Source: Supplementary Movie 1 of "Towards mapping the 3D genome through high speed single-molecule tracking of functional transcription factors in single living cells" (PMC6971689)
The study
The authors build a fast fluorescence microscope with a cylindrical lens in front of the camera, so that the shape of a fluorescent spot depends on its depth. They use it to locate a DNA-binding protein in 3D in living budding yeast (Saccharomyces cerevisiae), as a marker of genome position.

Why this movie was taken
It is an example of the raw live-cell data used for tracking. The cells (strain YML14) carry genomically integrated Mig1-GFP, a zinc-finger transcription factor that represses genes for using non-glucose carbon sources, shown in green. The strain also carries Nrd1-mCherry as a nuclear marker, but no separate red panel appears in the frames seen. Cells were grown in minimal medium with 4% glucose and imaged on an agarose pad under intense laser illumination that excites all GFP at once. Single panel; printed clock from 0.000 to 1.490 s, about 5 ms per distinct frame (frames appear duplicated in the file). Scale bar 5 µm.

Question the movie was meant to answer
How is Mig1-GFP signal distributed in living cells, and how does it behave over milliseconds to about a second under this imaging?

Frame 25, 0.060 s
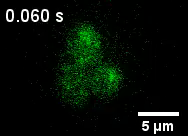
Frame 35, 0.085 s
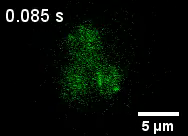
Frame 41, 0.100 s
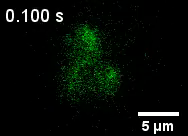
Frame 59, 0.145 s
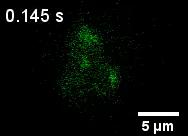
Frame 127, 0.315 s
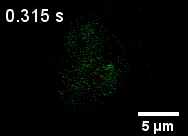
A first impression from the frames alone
One small site is re-lit repeatedly at nearly the same place, with a second preferred site toward the lower edge. Seen: in the sampled exposures at 0.060, 0.100, 0.210, 0.505, 0.510 and 0.635 s the brightest signal falls within roughly 0.4 µm of one point, and a spot at 1.060 s lies about as close. Other compact spots (0.425 and 0.895 s) sit about 1 µm away near the lower cell edge, within about 0.4 µm of each other. The notes treated the site as a patch with changing positions; emission instead seems to favour two sub-sites. Established: other work reports multi-molecule Mig1 clusters that turn over slowly compared with this movie. Inference: different Mig1 molecules, or blinking GFPs, may report a persistent chromatin hub, with the second site being another locus, a position at the nuclear edge, or cytoplasmic. A small dense nucleus emitting at random from its centre could also give the first site.

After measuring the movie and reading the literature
Repeated flashes roughly follow the bright patch
Brief flashes of a fluorescent gene-repressing protein do recur on one side of one yeast cell, but about 55 flash events from all 300 exposures are spread much as the cell's bright (probably nuclear) patch predicts, giving no good evidence for two special sites.

First, what could not be tested: there is no second movie, no red nuclear channel, no DNA-binding mutant and no labelled target gene. Anything about chromatin hubs is therefore inference, and the counts come from one cell.

Mig1 is a repressor found mainly in the yeast nucleus when glucose is plentiful. Under this strong light its GFP bleaches quickly and the crowd thins until separate spots flash. The first reader saw several flashes in the lower-right cell near one point, and two nearer the lower edge.

The coordinates hold. In 7 of 7 frames cited for the first site the brightest smoothed pixel lies within 0.34 µm of one point; the 2 lower spots are about 1 µm away. The spots are real signal. But in 2 of the 7 no separate spot rises above the patch, and the sampled stills missed other bright positions, including a run at 0.585-0.610 s about 0.9 µm above the main site.

I ran the reader's own test on all 300 exposures. The early bright patch is centred close to the supposed main site. Random draws from it give as dense a best group as the real 55 events (16.9 expected, 16 seen) and as strong a best pair (25.1 expected, 25 seen). I then made synthetic movies and passed them through the whole detector. Patch-only flashes gave a densest group of 13.9, against 13 of 58 real events.

Two results lean the other way. The main site holds 13 of 58 events where synthetic movies give 10.1, and the lower site 7 where they give 4.7, each at p about 0.09, with sites chosen from these same data. A two-Gaussian description also beats one Gaussian for the weaker spots, though not for stronger events or by BIC. The synthetic movies would have exposed two strong sites (96-100% of runs at 40%+20% of flashes) but could miss weaker ones (30-94% at 20%+10%). So strong two-site preference is rejected, and a weak one is unproven.

In the top cell, 59 events in the bright pole also show no excess (10 against 14.1). They are more spread than the patch, so the smooth-patch model is only approximate.

The simplest reading is a small bright compartment, probably the nucleus, emitting across its width: the reader's own last alternative. The source paper already maps nuclear Mig1 foci, and earlier work reports mixed mobile and immobile nuclear clusters. A hub claim would need labelled loci, as used for Gal4.

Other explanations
1. Two strong persistent sites (about 40%+20% of flashes or more): about 2%; synthetic movies reject it.
2. A weak preference, roughly 10-30% of flashes beyond the patch at one or both places: about 10-15%. For: p about 0.09-0.10 at each site. Against: no densest-disc or two-disc excess; not excluded (20%+10%: 15% of runs have a densest disc as low as real, but only 4% a site 2 share as low). Even if true, a chromatin hub would remain untested.
3. Several DNA-bound Mig1 foci dispersed in the nucleus, as the source paper maps: compatible with the best explanation and not separable here, since most linked tracks last 1 exposure (61 of 77).
4. Blinking or lingering of one molecule within short runs (0.505-0.520, 0.585-0.610, 0.635-0.655 s): plausible for those runs, untested.
5. Some lower spots cytoplasmic or at the nuclear edge: open.
6. Noise or compression artefact for the strong spots: under 5%. Drift: excluded as main cause.

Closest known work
PMC6971689 (source, read in full): nearest. Same strain, movie and nuclear foci, positions pooled over 25 cells; no per-site recurrence test.
PMC5602325 (opened, keyword passages): Mig1-GFP nuclear clusters of about 7 molecules in glucose, 20-30% of nuclear foci immobile, others D 1-2 µm²/s, bound foci turnover >100 s. Covers nuclear spots of mixed mobility; not repeated lighting of one site.
PMC8343463 (opened, passages): Mig1 nuclear foci in 4% glucose; stoichiometry.
PMC10287935 (opened, passages): Gal4 clusters overlap labelled GAL loci in yeast; it has the locus labels this movie lacks and limits its distance threshold because random overlap is expected in a nucleus <2 µm.
Left as new: nothing established; only a weak, untested lean toward two places in one cell.

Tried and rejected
Plain Poisson noise null: too narrow, as pixel noise is correlated (0.18-0.35 in x); the correlation readout in a check was a bug. Pair counts in a check fell below the null but lacked detection correction and event merging. A deconvolved-patch null predicts tighter clustering than seen (p>=0.87) but depends on an assumed spot width. First synthetic movies gave too few events (34 against 58), so their count p-values (0.02, 0.00, 0.00) are not comparable; by share the same run gave 0.85, 0.30, 0.15. A check matched the event number and replaces it, with assumed flash duration, width and motion, at the upper end of the flash numbers tried. Position-only power is lower for 30 events (35-76% for the one-disc test at 30-40% site 1); a check is preferred. Diffusion values from linked steps are inflated by noise and mislinking and not used. Halves of the movie share site 1 at z>3.5 but disagree at z>5.5.

